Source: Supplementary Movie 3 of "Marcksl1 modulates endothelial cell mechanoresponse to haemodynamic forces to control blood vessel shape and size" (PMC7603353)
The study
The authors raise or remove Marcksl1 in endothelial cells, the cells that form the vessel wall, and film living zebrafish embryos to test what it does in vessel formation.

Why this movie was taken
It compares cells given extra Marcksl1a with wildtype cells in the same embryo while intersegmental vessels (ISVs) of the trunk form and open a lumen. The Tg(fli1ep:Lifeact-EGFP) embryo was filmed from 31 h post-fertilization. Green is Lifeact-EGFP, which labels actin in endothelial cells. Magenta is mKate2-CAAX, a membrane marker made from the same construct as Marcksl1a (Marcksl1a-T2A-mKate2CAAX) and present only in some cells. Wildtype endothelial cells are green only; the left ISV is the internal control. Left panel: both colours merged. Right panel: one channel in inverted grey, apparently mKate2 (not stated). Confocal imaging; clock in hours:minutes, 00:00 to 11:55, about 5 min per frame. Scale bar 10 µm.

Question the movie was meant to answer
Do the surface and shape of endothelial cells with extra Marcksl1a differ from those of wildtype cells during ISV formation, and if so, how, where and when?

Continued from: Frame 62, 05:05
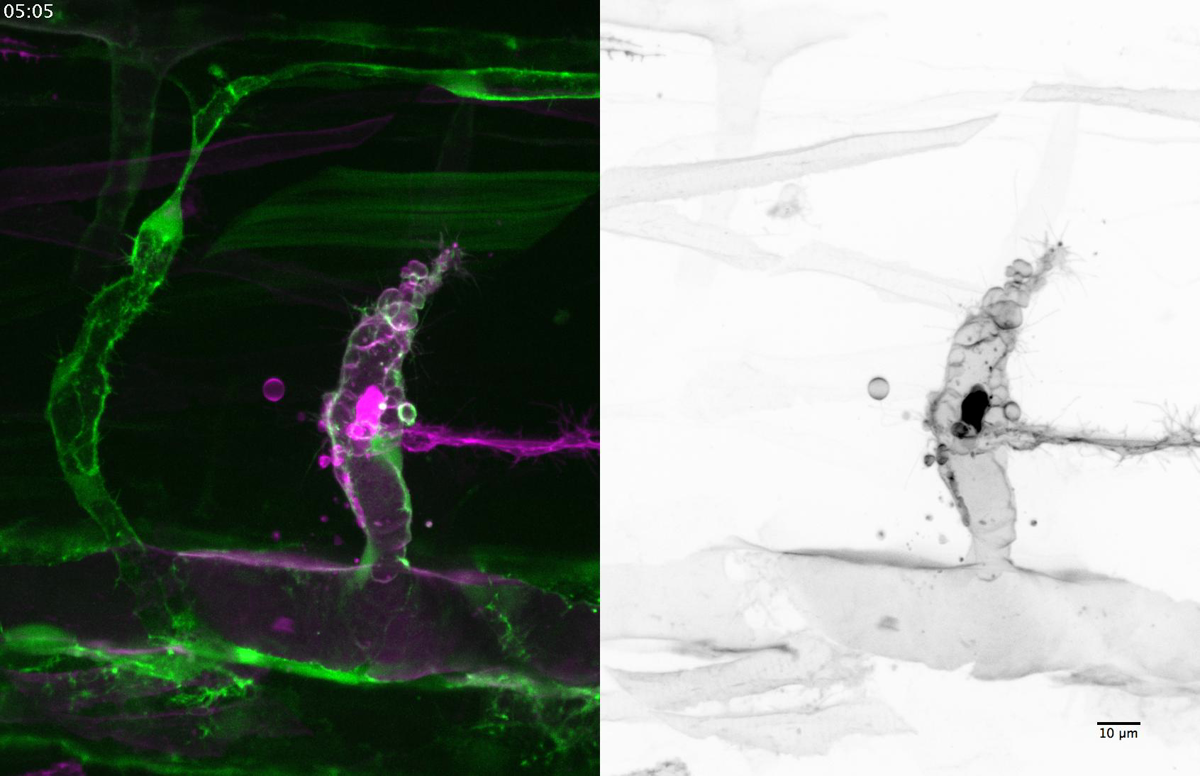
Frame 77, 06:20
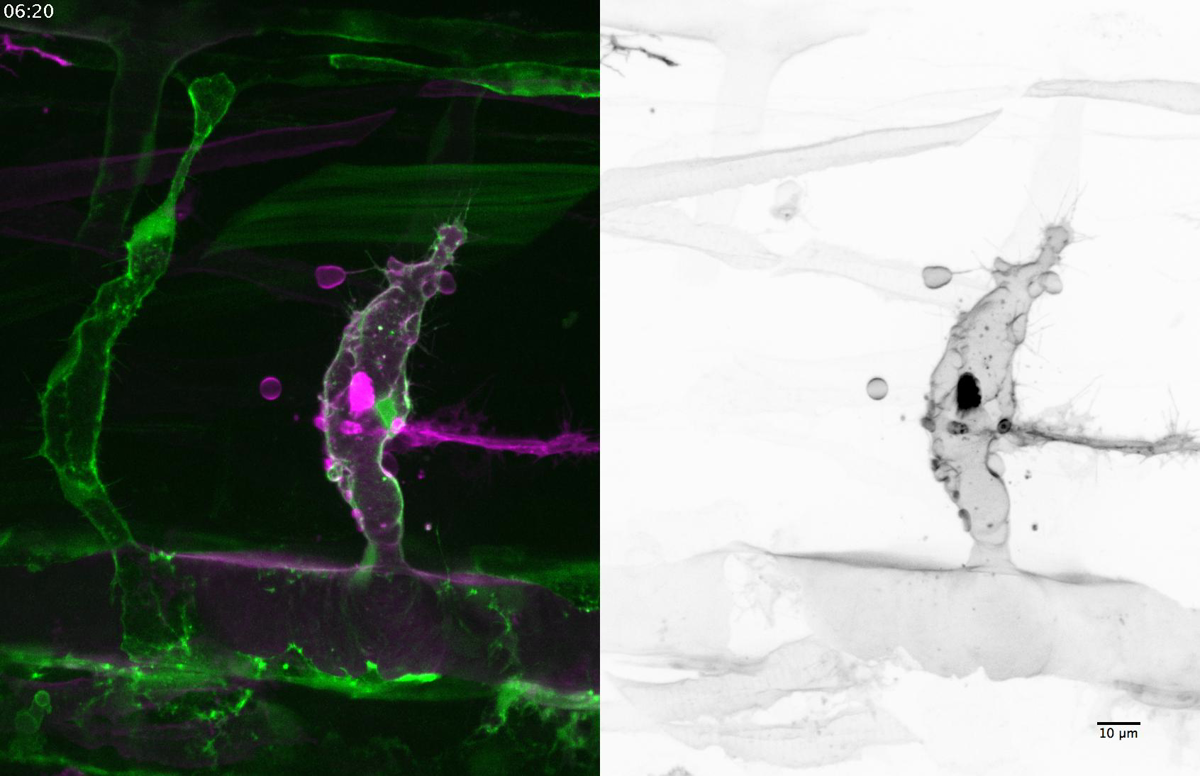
The Marcksl1a-expressing ISV now inflates into a nearly continuous wide tube, suggesting that its lumen compartments have joined past the constriction. Blebs still stud the body at 05:05, and a large Lifeact-coated ring stands dorsally from 05:10 to 05:35. From 05:40, smooth walls run from the aorta almost to the tip. The putative nucleus presses against one wall, as expected if a lumen fills the middle, while the lodged cell stays in mid-vessel.

The cortex is still unreliable: a second Lifeact-poor bulb emerges at 05:35, hangs on a tether about 15 µm long by 05:40 and persists, repeating the earlier escape of membrane. By 06:20 the walls undulate again and bulges return around the stalk.

The wildtype ISV loses its visible DLAV link. The DLAV segment beside it thins to a thread at 05:40 and is broken at 05:45; both ends then draw apart, leaving the ISV by 06:20 as a blunt, unblebbed club. This looks like pruning, so dorsal withdrawal is not unique to the Marcksl1a-expressing vessel; persistent blebbing distinguishes the two better.

Near the Marcksl1a-expressing ISV, a spiky, Lifeact-bright, mKate2-negative process spans the aorta's flank, possibly a sprout from the vein below.

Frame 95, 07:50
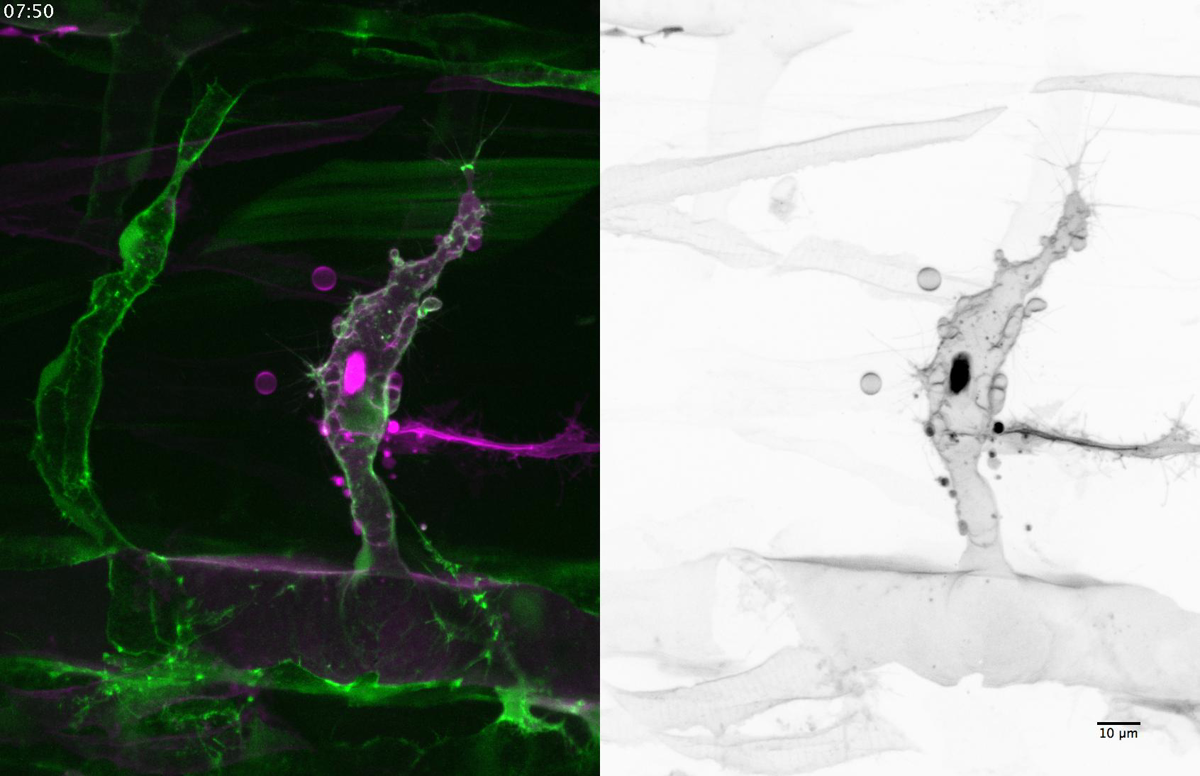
The Marcksl1a-expressing ISV resumes climbing, so its earlier retreat was not permanent. Its stalk lengthens and its tip advances by roughly 15 µm, ending at 07:50 in a Lifeact-bright point with a fan of filopodia, but no DLAV link is visible.

The smooth tube does not last. The second bulb keeps a thin tether to the shoulder at 06:45, loses it by 06:50 and persists as a sphere, again suggesting shed membrane. A lobed bulge unfolds from the same shoulder at 07:15–07:20, touches the sphere, and is gone by 07:25. Beside the lodged cell, a Lifeact-poor bulge appears at 07:05; filopodia occupy that flank by 07:50. The tube then narrows above the aorta and the putative nucleus spreads across it, suggesting partial deflation.

From 07:05 the Lifeact-bright, mKate2-negative process climbs past the aorta. At 07:45–07:50 one of its filopodia appears to touch this ISV, but its body does not yet. It is probably a secondary sprout from the vein, though projection could fake contact.

The wildtype ISV broadens at its dorsal end, still unblebbed.

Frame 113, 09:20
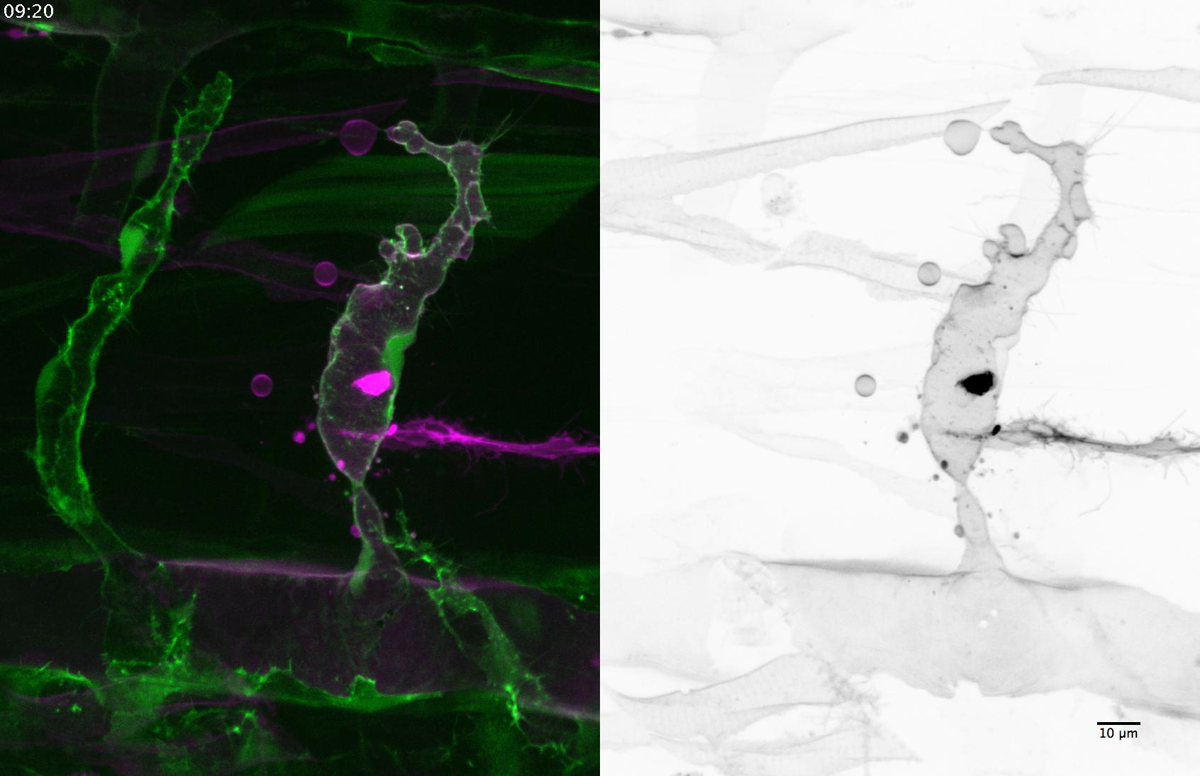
The Marcksl1a-expressing ISV inflates dorsally while its link to the aorta narrows. Its walls smooth into a wide chamber that fills through the stalk to the tip by 09:05, with the putative nucleus pressed against one wall. Below, the segment above the aorta thins and by 09:20 pinches to a narrow neck just under the chamber. The chamber may be holding trapped fluid, or the inlet may still be slightly open.

Blebbing now concentrates at the shoulder and tip. A Lifeact-coated bulge beside the nucleus at 08:05 is gone by 08:20, when large, mostly Lifeact-poor bulges erupt at the tip. A side branch ending in bulbs follows by 09:05. By 09:20 a large Lifeact-poor sphere hangs from it on a thread barely visible, so it has not been shed.

The probable venous sprout thickens, and from about 08:45 its leading end meets the ISV below the pinch. Aorta, vein and ISV may thus be joining three ways, the usual step before an ISV stays arterial or becomes venous (PMC6737902). Narrowing above the aorta can also occur without such a sprout in some ISVs (PMC6737902), so the sprout need not be causing the pinch.

The wildtype ISV widens slightly at its dorsal neck and holds its width ventrally, unblebbed and still unlinked to the DLAV.

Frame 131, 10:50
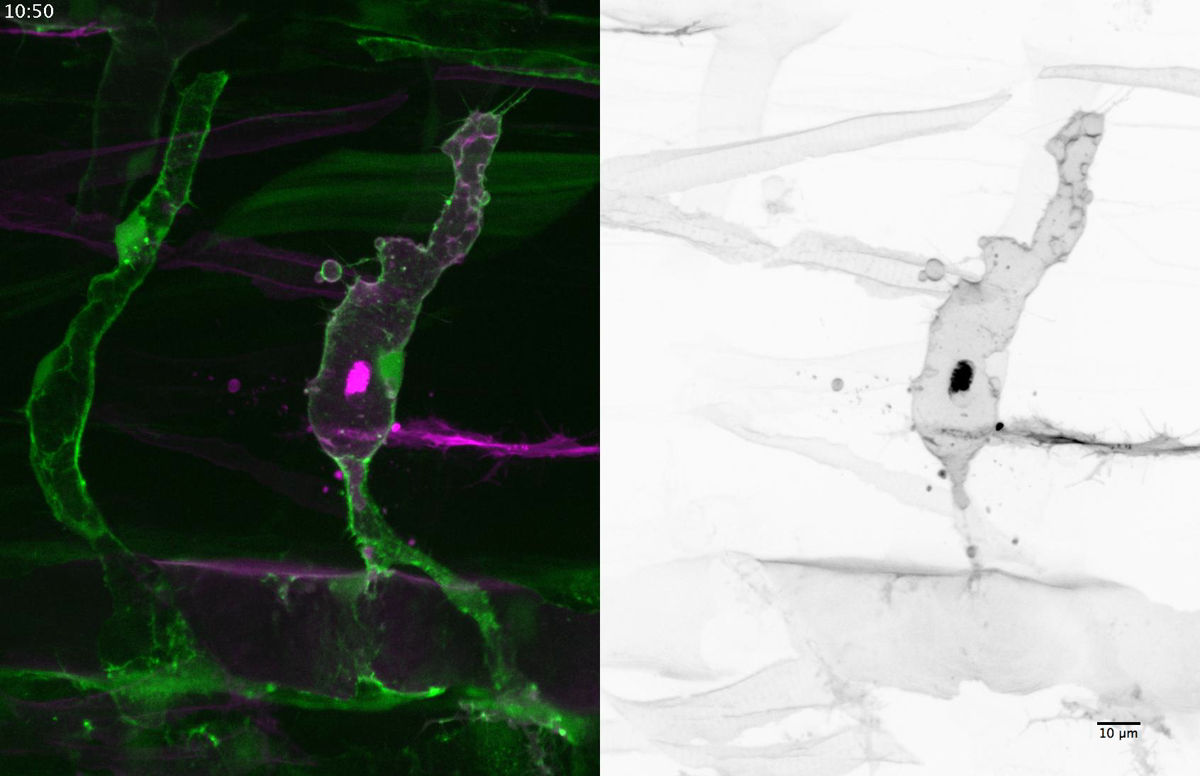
The Marcksl1a-expressing ISV is exchanging its aortic root for a probable venous one. At 09:25–09:35 only a thread joins its chamber to the root. The Lifeact-bright, mKate2-negative sprout then runs along this neck, reaches the chamber by about 10:05 and ensheathes the neck by 10:25. The aortic root shrinks to a thin strand by 10:35, and its Lifeact-rich base, probably a cell body, spreads into the aortic roof. Losing the aortic root while the sprout connection thickens fits conversion to a vein. Whether the new route carries flow is unclear, but the chamber stays inflated, so fluid may be trapped.

Blebs also recover. The dorsal sphere, held on a beaded strand, gains a Lifeact coat at 09:35–09:50 and is gone by 09:55 as the side branch withdraws. The shoulder sphere stays Lifeact-poor until a Lifeact-bright strand from the shoulder reaches it about 10:20; its coat then builds to 10:50, suggesting renewed contact rather than a lasting tether.

The most ventral sphere crumples at 09:50 into debris and a smaller sphere. A motile Lifeact-positive cell crawls past at 09:40–09:55, about 15 µm away at 09:50; a phagocyte may have bitten it, though contact is not seen.

Thin filopodia now reach toward the DLAV. The wildtype ISV's dorsal neck opens to about 9 µm and stays smooth.

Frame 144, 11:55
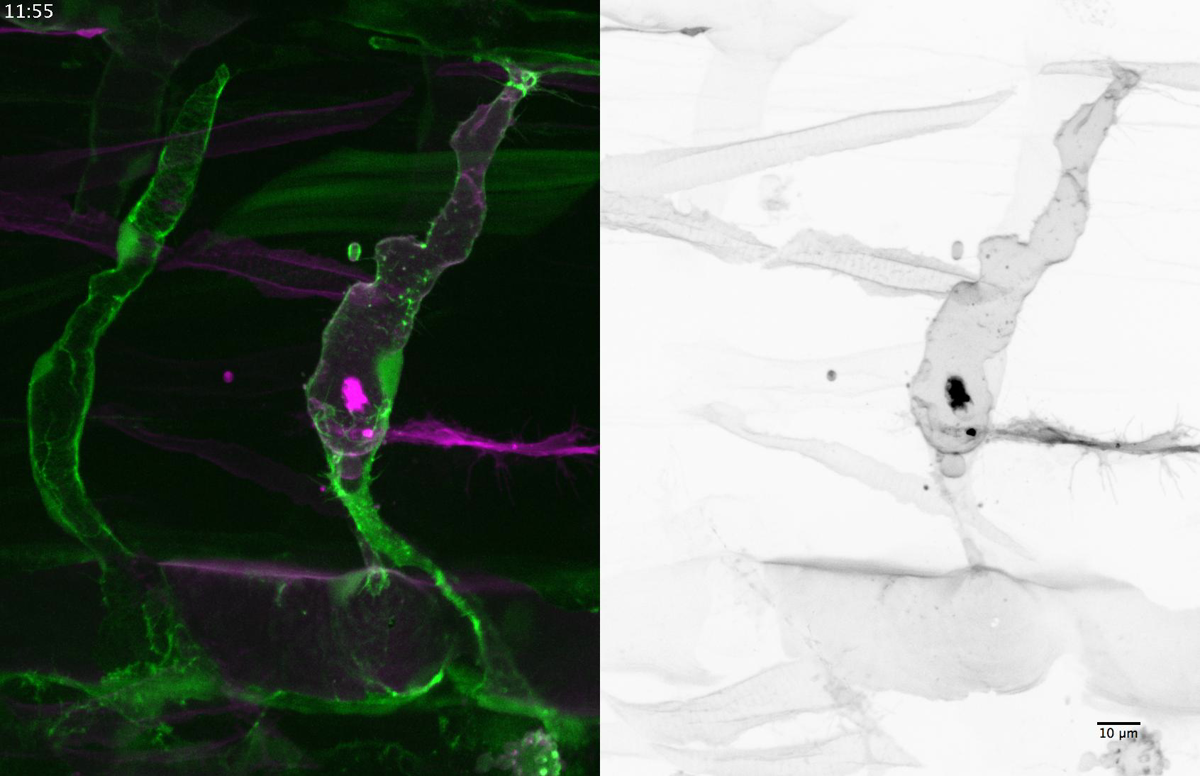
The Marcksl1a-expressing ISV finally appears to join the DLAV while its root passes to the probable venous sprout. Its tip tapers and climbs roughly 10 µm, and from 11:35 a Lifeact-bright patch with small loops marks the meeting point, as expected of a forming junction, though an open lumen there is not shown. The mKate2-positive neck draws back into the chamber base by 11:20, leaving the mKate2-negative sprout to form the trunk, with only a faint strand to the aorta.

Blebs fade from the stalk as its walls smooth, while Lifeact-lined folds gather at the chamber base. A ring appears there at 11:45 and an mKate2-lined bulge projects into the sprout by 11:55, perhaps lumen pressing into the new segment, perhaps another bleb. The lodged cell stays put, so strong flow is unlikely.

The shoulder sphere shrinks, keeps its Lifeact coat and loses its visible connection by 11:45. The wildtype ISV stays narrower and unblebbed, with fine transverse Lifeact bands dorsally, still unlinked to the DLAV. Across the movie, excess Marcksl1a therefore accompanies a wider vessel with an unstable, blebbing surface.

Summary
ISVs grow from the aorta toward the DLAV while blood pressure opens a lumen, and cortical actin must yield without letting the membrane tear free. The Marcksl1a-expressing ISV starts broad and covered in filopodia (00:00). From about 00:25 its endothelial membrane blebs beside the nucleus; some bulges first appear Lifeact-poor and then gain actin coats, as expected when membrane detaches and cortex reforms. The body repeatedly inflates and crumples, and bulbs escape on tethers from 03:45 and 05:35. A nearly continuous wide tube forms after 05:40, but blebs return by 06:20. The tip retreats until about 05:05, then climbs. A probable venous sprout passes the aorta from 07:05, meets the ISV about 08:45, reaches its chamber by about 10:05 and has replaced most of the aortic root by 11:20. By 11:55 the walls are smoother and the tip appears to meet the DLAV. The wildtype ISV divides a cell (02:00–02:15), lumenises with a smooth outline, loses its visible DLAV link at 05:45, and never visibly blebs.

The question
Partly answered. The Marcksl1a-expressing ISV differs clearly: dense flank filopodia at 00:00, then hours of blebbing at the constriction, shoulder, stalk and tip (01:35, 03:50, 07:50), and an irregular, widened body. At 11:55 it is smoother but still wider, about 16–20 µm across its body against 9–14 µm in the wildtype ISV. The link to lumen inflation is plausible, since blebbing accompanies filling and collapse; in another movie of this study, blebs on Marcksl1-expressing vessels fill with a plasma dye, so many bulges here may also hold lumen fluid, which this movie cannot show.

Cause is less certain. The movie compares one vessel of each kind, and the expressing one began less advanced, carried a lodged cell and lacked a clear DLAV link. There is no mKate2-CAAX-only control, and wildtype cells here lack the membrane marker, so Lifeact-poor blebs could be missed. A membrane-labelled wildtype ISV in another movie shows no comparable blebs over about 3 h, which helps, though it is older (2 dpf).

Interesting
Endothelial membrane may be shed. Bulbs lose their tethers (by 04:30 and 06:50) and persist as spheres for hours. The shoulder sphere gained a Lifeact coat only after a strand from the vessel reached it about 10:20, which suggests renewed contact, although on another Marcksl1 vessel of this study a bulb stayed on a thin tether for well over an hour. Moderately sure. Photobleaching the sphere and watching for recovery from the vessel would test continuity. The most ventral sphere crumpled at 09:50 while a motile Lifeact-positive cell passed nearby; a macrophage reporter would test clearance.

The blebbing ISV appears to switch from aortic to venous supply (07:05–11:55), so an unstable cortex need not prevent remodelling. Such conversion is normal for about half of ISVs (PMC6737902), so it need not reflect Marcksl1a. Fairly sure of the sprout and root loss, unsure of its venous origin or flow. An arterial–venous reporter with a blood tracer would test this; comparing many ISVs would show whether Marcksl1a biases the outcome.

The wildtype ISV loses its visible DLAV link at 05:45, after the DLAV segment thins to a thread, and fine transverse Lifeact bands appear dorsally by 11:55. This could be normal pruning, low flow or imaging stress, with the bands perhaps circumferential actin. Sure of the separation in this view, unsure of cause. Junction and flow imaging, with sparsely imaged siblings, would help.

